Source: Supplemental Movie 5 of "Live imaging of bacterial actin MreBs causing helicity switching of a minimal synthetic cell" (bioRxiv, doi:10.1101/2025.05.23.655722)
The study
The authors express Spiroplasma eriocheiris bacterial actins MreB4 and MreB5 in the wall-less minimal synthetic bacterium JCVI-syn3B, where earlier work showed certain MreB pairs can reconstitute Spiroplasma-like helicity shifting. They label each MreB and study its role and behaviour.

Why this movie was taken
It belongs to a set (Movies 3-5) testing a small label on MreB4, the 12-residue tetracysteine (TC) motif, which binds the dye FlAsH. The motif was placed at the N-terminus, at the C-terminus, or immediately after residue Y225. From the order in the text this is probably the Y225 insertion, but the caption does not say so; MreB5 is presumably co-expressed. Single grey-scale panel, apparently phase contrast, with cells dark on grey; no fluorescence channel is shown. By the general methods, cells are on glass in a tunnel chamber in buffer with 0.4% methylcellulose. Scale bar 10 µm. No clock is printed; the general methods give 30 frames per second, not confirmed for this file.

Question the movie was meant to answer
What shape do cells carrying TC-tagged MreB4 have, and do any parts of them change shape or position over time?

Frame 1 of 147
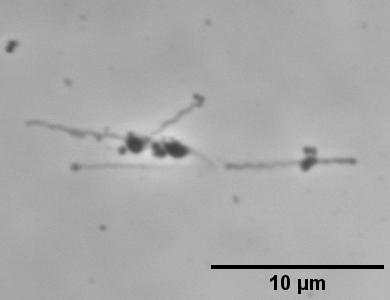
These cells are JCVI-syn3B, a minimal mycoplasma-derived bacterium with no peptidoglycan wall, so a soft membrane and whatever lies beneath it set their shape. Without added MreBs, syn3B cells are known to be roughly spherical. Spiroplasma swims by switching the handedness of its helical body, and its MreBs, ATP-hydrolysing actin relatives that form filaments along the membrane, are thought to drive this. In earlier work, certain MreB pairs made syn3B cells helical and able to switch. Here MreB4 carries the small TC motif, probably after Y225, and MreB5 is presumably its partner. The test is whether tagged MreB4 still supports shape and movement.

At the start, the cells are strongly remodelled. Several have thin extensions, roughly 3-8 µm long, some joined to or overlapping dense rounded bodies up to about 1 µm across. The upper extension and the right-hand cell have gently wavy outlines, consistent with a helix seen in projection, although handedness cannot be read here. The rounded bodies are probably cell parts where the cytoskeleton does not hold the membrane narrow, or clustered cells. Phase contrast shows cell mass, not MreB, so filament placement is inferred. One still frame cannot show whether any part is active or merely drifting.

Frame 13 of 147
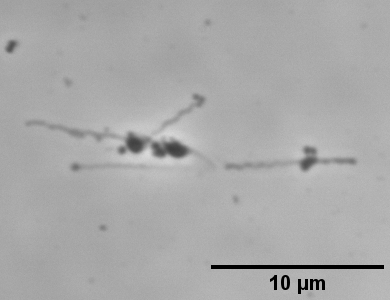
The cells keep their overall form over this interval, about 0.4 s if the 30 frames-per-second rate applies, but the right-hand cell is not rigid. Its left arm bows sideways by about 0.04 µm near 0.3 s. This is below the optical resolution but well above the roughly 0.003 µm scatter of the fixed bodies. Most of the arm moves together, its outer tip stays put and its waves keep their places along the arm, so the cell flexes like a held, slightly slack filament and no kink or change of winding travels along it. In swimming Spiroplasma, helicity changes run along the body within fractions of a second, and that kind of continuous switching is not visible here, although occasional switching remains possible.

The other extensions and the large rounded bodies stay still. A bare membrane tube this thin would probably wobble or round up, so steadiness suggests an internal MreB scaffold, adhesion to the glass, or both. The arm's fixed tip and nearby still particles favour adhesion at points. Immobility therefore does not yet show that the TC tag has disabled MreB4.

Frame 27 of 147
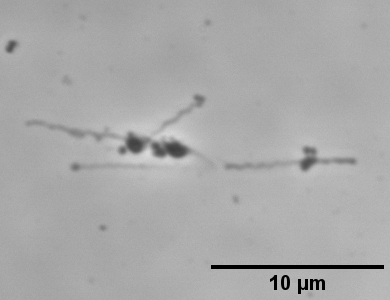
The hooked tip of the upper extension folds while its shaft holds still. The hook tightens slightly near 0.7 s, relaxes, then draws in at about 0.8 s and stays compact to the end of the interval (about 0.9 s in total, if 30 frames per second applies). Its end moves by somewhat under 0.1 µm, which could be bending, or a small tilt of a loosely held end, rather than MreB activity. The shaft's crests and troughs keep their places, so no helicity change travels along it. The left arm of the right-hand cell continues to flex sideways by about 0.02 µm either way, and the large rounded bodies stay put.

One small particle above the left-hand extension shifts by roughly 0.1 µm and fades, probably moving out of focus. This qualifies the earlier note that nearby particles are still: at least one is loosely held and thermally jostled. Most extensions stay steadier than it does, as expected if they are stuck to the glass, stiffened by an internal scaffold, or both. Their fixed waves fit a static helix, with no evidence yet of active switching.

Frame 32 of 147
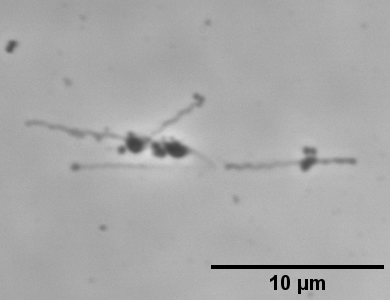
The free tip of the upper extension moves while the rest of that cell holds still. Its hook, compact at the start, opens within about 0.1 s (if 30 frames per second applies) into a clear bend with a gap, displacing the end by somewhat under 0.1 µm. The earlier compaction therefore looks like one phase of a reversible tip movement rather than lasting shortening. The shaft below keeps its waves in place, so no helicity change travels down it.

The tip is probably free of the glass, while the shaft is held by adhesion, an internal scaffold or both. Thermal rocking of a flexible end, or its rotation in and out of the focal plane, is the simplest explanation, because a loose particle nearby moves back by a similar distance and the right-hand cell's left arm bows about 0.03 µm sideways in the same fraction of a second. Local MreB-driven bending remains possible, but would be better supported by repeated, directional movement or spread along the shaft. The large rounded bodies show no clear change.

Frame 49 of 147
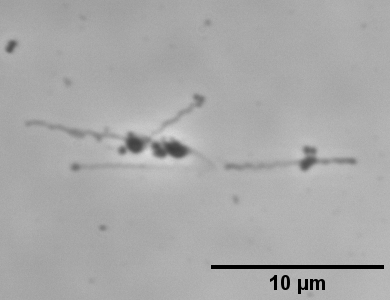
The tip of the upper extension folds and reopens once more while its shaft holds still. Its hook is open at first, draws in near 1.4 s for about 0.1 s, opens again, and is half-tightened at the end (about 1.6 s in total, if 30 frames per second applies). The fold is as large as the earlier one, so the movement recurs, but it still does not spread into the shaft. A brief, reversible excursion like this fits a loosely held end rocking thermally, although a local MreB-driven bend is not excluded.

The left arm of the right-hand cell also bows sideways by up to about 0.05 µm and springs back, with its outer tip fixed and its waves in place. The other extensions and the large rounded bodies do not change, and no helicity change passes along any cell. The persistent waves remain consistent with a static helical scaffold. Whether the missing switching reflects the tag, adhesion or inactive cells cannot be separated here. In earlier work, fusing the larger mCherry to MreB4 gave cells without conspicuous helicity or movement (PMC9710875), so a tag effect is plausible.

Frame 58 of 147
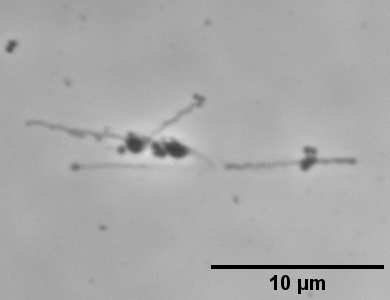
The cells do not visibly change shape over this further 0.3 s (about 1.9 s in total, if 30 frames per second applies). The wavy extensions keep their crests and troughs, the rounded bodies keep their size and position, and the fine tail leaving the central bodies holds its curve. The bent tip of the upper extension varies only slightly from moment to moment, with no net direction and nothing spreading into the shaft.

The tail is informative because it is among the thinnest and faintest processes here, and a free, soft membrane tube of that width would be expected to fluctuate. Its steadiness probably means it is held by the glass, with or without an internal MreB scaffold. The record so far therefore supports a lasting elongated, wavy form in cells with tagged MreB4, but gives no evidence of helicity switching. It cannot yet show whether the tag prevents switching.

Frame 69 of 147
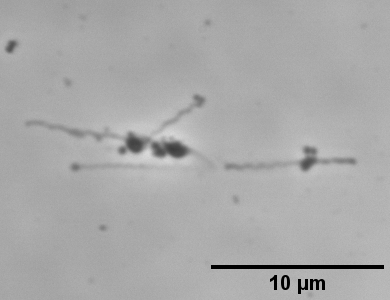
The upper extension's tip folds back towards its compact form while its shaft holds still. Its hook stays open for most of this interval, then the gap inside it fills within roughly 0.1 s near the end (about 2.3 s in total, if 30 frames per second applies). In the same moment a small shoulder on the edge of the larger central body shifts sideways by about 0.06 µm. The two parts lie well apart and earlier folds had no such partner, so this is probably coincidence rather than a signal passing between them. The shoulder may be a small cell or bleb held loosely against the body.

The left arm of the right-hand cell bows sideways by about 0.04 µm near 2.0 s, springs back within about 0.1 s, then begins to bow again. Irregular, back-and-forth movements of less than 0.1 µm in three unconnected places fit loosely held parts driven thermally. Local MreB-driven bending is not excluded, but the shaft's waves do not shift, so no helicity change spreads from the tip. The wavy form stays stable and switching undetected.

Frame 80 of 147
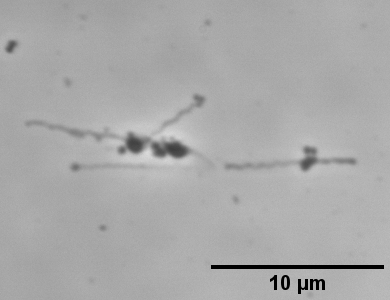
The upper extension's tip stays folded while two other parts of the cells move slightly (about 2.6 s in total, if 30 frames per second applies). The left arm of the right-hand cell, bowed to one side at first, relaxes by about 0.05 µm, and the shoulder on the larger central body stays in its shifted position until it begins to return at the end. The arm moves as one piece along its length, with no delay from end to end, so this is sideways flexing and not a kink travelling along it.

The fixed waves are informative in themselves. Along that left arm, crests recur regularly every 0.8-0.9 µm; on the upper extension they are less even, about 0.8-1.2 µm apart. The helical pitch of S. eriocheiris is 0.81 ± 0.14 µm (PMC5289999), so the arm's spacing fits a helix templated by MreB filaments better than random membrane wrinkling, although a flat wave cannot be excluded. A switch of handedness, or rotation of the helix about its axis, should shift these crests along the cell, and they do not shift. Tagged MreB4 probably still permits helical shape, while its capacity for switching remains untested in cells that may be stuck to the glass.

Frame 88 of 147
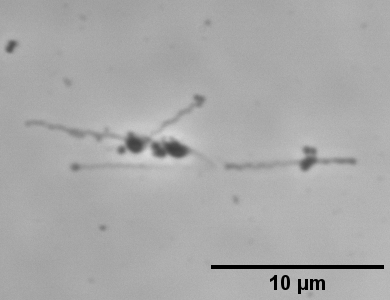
The upper extension's tip loosens and refolds within about 0.1 s near 2.7 s, then stays compact to the end of the interval (about 2.9 s in total, if 30 frames per second applies). At nearly the same time the shoulder on the larger central body returns, ending a displacement of about half a second. Both therefore move between preferred positions rather than drifting away. The crests on the shaft and on the right-hand cell keep their places, although the left arm of that cell bows about 0.02 µm to the opposite side and partly recovers.

The extensions are not all alike, which qualifies my case for a helical scaffold. The one below the central bodies, ending in a small bulb, runs almost straight with no clear crests, yet it is steadier than the wavy left arm. Its MreB filaments may be fewer or arranged without a helical twist, or its waves may simply be too shallow or out of focus to resolve. Because steadiness does not depend on visible waves here, adhesion to the glass probably contributes to it. Helicity switching remains undetected.

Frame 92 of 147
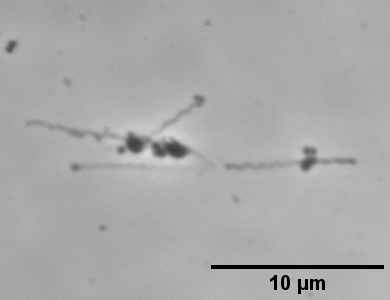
The cells do not visibly change shape over this further 0.13 s or so (about 3.0 s in total, if 30 frames per second applies). The upper extension's hooked tip stays compact, its shaft and the right-hand cell keep their crests in register, and the fine tail from the central bodies holds its curve. The left arm of the right-hand cell moves sideways by only about 0.02 µm.

Even this short interval has some value as a test. In swimming Spiroplasma, the kinks between left- and right-handed segments travel at roughly 10-12 µm/s (PMC6244147), so one moving at that speed would cover over 1 µm here, more than one wave of the right-hand arm. None does. In syn3B carrying seven Spiroplasma genes, helix movement was about as fast as in Spiroplasma (PMC9710875), but switching with two MreBs could be slower or rarer. This excludes only a Spiroplasma-like kink on the visible extensions during this interval. It does not show whether tagged MreB4 can drive one in cells free of the glass.

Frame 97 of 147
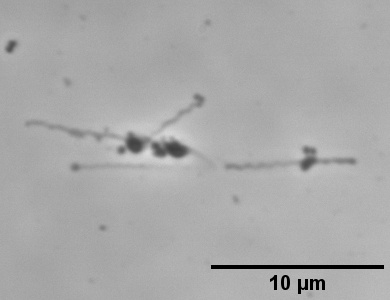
The upper extension's tip opens again while the rest of that cell holds still. Its hook stays compact and varies only slightly for most of this interval, then spreads into a clearer bend with a notch inside it at the very end, about 3.2 s in total if 30 frames per second applies. The end shifts by somewhat under 0.1 µm, below the optical resolution.

The tip has now folded and reopened several times, with compact phases lasting from about 0.1 s to half a second and open phases from under 0.1 s to about 0.7 s, returning each time to much the same shapes. A short end rocking thermally about a tether, or tilting through focus, would probably do this. Local MreB-driven bending is not excluded, but the shaft's crests stay in register right up to the hook, so the movement is not the start of a travelling helicity change. The left arm of the right-hand cell flexes sideways by only about 0.02 µm, and the large rounded bodies show no clear change.

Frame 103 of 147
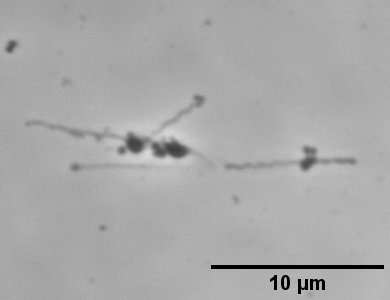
The upper extension's tip closes again, only about 0.2 s after it opened (about 3.4 s in total, if 30 frames per second applies). Its hook stays open, with the notch clear, for most of this interval, then draws in over one or two frames, its end moving by somewhat under 0.1 µm, below the optical resolution. The shaft below keeps its crests in register, so the refolding does not spread as a helicity change.

This brief open phase adds to the spread of dwell times already seen. Such irregular timing fits thermal rocking of a short, partly tethered end better than a regular MreB-driven beat, though irregular motor activity is not excluded. The loose particle above the left-hand extension also fades and shifts slightly, showing that Brownian movement of this size occurs nearby. The left arm of the right-hand cell flexes sideways by about 0.03 µm with its outer tip fixed. The other extensions and the large rounded bodies show no clear change.

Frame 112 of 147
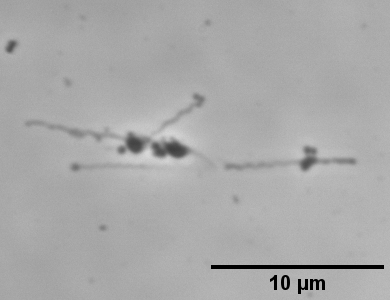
The upper extension's tip opens again while its shaft holds still. The hook is compact at first, loosens over about 0.1 s, then stays bent with a gap inside it to the end (about 3.7 s in total, if 30 frames per second applies). The elbow where the hook meets the shaft barely moves, so the last 0.5 µm or so probably pivots there, with its end shifting by somewhat under 0.1 µm.

This hinged segment is shorter than one Spiroplasma-like helical turn. A handedness flip confined to it could therefore look like simple folding, and phase contrast cannot separate the two. Passive thermal rocking remains the simpler reading: the tip passes through an intermediate form and its timing is irregular, while the loose particle nearby shifts by a similar distance. The left arm of the right-hand cell also jitters sideways by about 0.04 µm. The shaft's crests and the arm's waves stay in register, so no helicity change spreads along a cell.

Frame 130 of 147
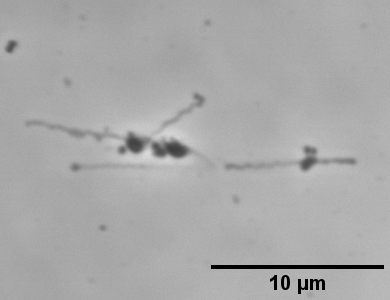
The upper extension's tip is open for most of this further 0.6 s (about 4.3 s in total, if 30 frames per second applies), but it does not stay still. It half-tightens twice and then folds almost fully for about one frame near 4.1 s, reopening within about 0.1 s. The shaft's crests stay in register and the large rounded bodies and fine tail hold their form.

These excursions range from partial to nearly complete and from one frame to longer, so the tip wanders about a favoured open bend and now and then reaches its compact form. Weak, reversible sticking to the glass or a stiff bend of its internal scaffold could set the favoured positions, with thermal motion tipping it between them. An MreB-driven flip between two states would look similar here, so the timing does not decide the cause. The left arm of the right-hand cell flexes by about 0.03 µm without any change running along it, and helicity switching remains undetected.

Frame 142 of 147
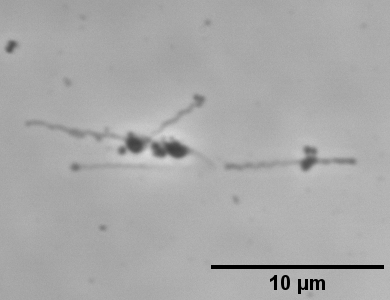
The upper extension's tip folds again while its shaft holds still. The hook stays open for most of this interval, then draws in over the last two frames so that its gap partly fills (about 4.7 s in total, if 30 frames per second applies). The end shifts by somewhat under 0.1 µm around a steady elbow.

The tip's small, irregular excursions therefore continue. A segment of about 0.5 µm on a truly free hinge should swing through much wider angles within a fraction of a second, even slowed by methylcellulose. The small range suggests a stiff bend in the internal scaffold, a tether to the glass, or both, with thermal motion acting against it; a local MreB-driven change is still not excluded. Meanwhile the left arm of the right-hand cell settles about 0.03 µm to one side and stays there, its outer tip fixed and its waves in place. This looks like slow bending of a filament held near its ends. The shaft's crests show no clear change, so helicity switching remains undetected.

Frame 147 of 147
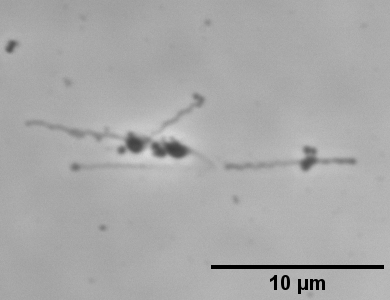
The upper extension's tip reopens, ending the latest folded phase after about 0.1 s (about 4.9 s in total, if 30 frames per second applies). The hook stays drawn in for two frames more, loosens within one or two frames and then holds its open bend, with its end moving by somewhat under 0.1 µm around a steady elbow. It returns to much the same open form as before, which fits a bent tip with a preferred position, set by its scaffold or by a tether and disturbed by thermal motion. A small MreB-driven flip is still not excluded.

The shaft's crests stay in register, and the left arm of the right-hand cell remains slightly bowed. Over the whole movie, cells with tagged MreB4 keep a stable elongated form, wavy in several extensions and probably helical. One tip flips between two shapes, one arm flexes as a whole, and a shoulder and a small body beside the central cells jostle slightly. No helicity change travels along any cell. Another movie of this study gives 17.5% or 50.4% motile cells for untagged MreB4-MreB5, depending on the promoter, so a few still cells cannot separate a tag defect from adhesion or ordinary inactivity.

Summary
JCVI-syn3B has no cell wall, so its membrane and any scaffold beneath it set its shape. Spiroplasma MreBs are actin relatives thought to form such a scaffold and, in swimming Spiroplasma, to drive changes of helix handedness. Here cells with TC-tagged MreB4, presumably with MreB5, carry thin extensions about 3-8 µm long, several wavy and some joined to or overlapping rounded bodies. If 30 frames per second applies, the movie lasts about 4.9 s. Throughout, the extensions keep their length and crests, and the large rounded bodies keep their size and position. The hooked tip of the upper extension moves by somewhat under 0.1 µm between an open and a compact form. It is compact near 0.8-0.9 s, 1.4 s, 2.2-3.2 s (with a brief loosening at 2.7 s), 3.4-3.5 s, 4.1 s and 4.7-4.8 s, and open for most of the rest. The left arm of the right-hand cell bows sideways over a total range of about 0.09 µm, with its outer tip fixed. A shoulder on the larger central body shifts by about 0.06 µm from about 2.2 to 2.7 s, and a small body beside the other jiggles. No change travels along any cell. An internal scaffold, adhesion to the glass, or both probably hold the rest still.

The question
The movie answers this partly. It is clear on shape: the cells are elongated, not simple spheres, with thin extensions and rounded bodies. Several extensions are wavy and probably helical, though one is nearly straight (frames 1, 49, 88 and 147). Movement is limited to small local shifts: one hooked tip, open in frames 1 and 147 and compact in frames 88 and 103; one arm that flexes as a whole; and small parts beside the central bodies. No cell travels and no helicity change passes along one. The movie cannot say whether the tag blocks switching, because adhesion or inactive cells could also explain it. In another movie of the study, cells with untagged MreB4-MreB5 are motile in 17.5% or 50.4% of cases depending on the promoter, so still cells are common without a tag. That movie also shows long extensions in cells with MreB5 alone under one promoter, so elongation by itself does not prove that tagged MreB4 works. Earlier, mCherry on MreB4 gave cells without conspicuous helicity or movement (PMC9710875). The movie also shows neither MreB nor FlAsH, and the insertion site is not confirmed.

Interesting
1. The upper tip moves between similar open and compact forms around a steady elbow, compact for a little over a quarter of the time, with phases from one frame to about 0.7 s. It could be a tethered or stiff end disturbed by thermal motion, or a small MreB-driven flip. I favour the thermal reading with moderate confidence. Faster imaging of detached cells, with ATP depleted or an ATPase-defective MreB5, would test it.

2. The right-hand cell's left arm flexes sideways as one piece while its crests, 0.8-0.9 µm apart, keep their places along it. The spacing is close to the 0.81 µm pitch of S. eriocheiris (PMC5289999), while the upper extension's crests are less even and the extension below the central bodies is nearly straight. This fits a helical scaffold that bends passively between points held near its ends, and MreB amount or arrangement may differ between extensions. Confidence is moderate for passive bending and low for the helix. FlAsH imaging with electron cryotomography of such extensions would test it.

3. Rounded bodies sit beside or along thin extensions, including midway along the right-hand cell, without visibly exchanging mass. They may be regions lacking a scaffold, or separate cells stuck on; the small one that jiggles beside the central bodies is probably only loosely attached. Confidence is low. Membrane and DNA dyes, with photobleaching of a cytoplasmic protein, would show whether they are continuous.

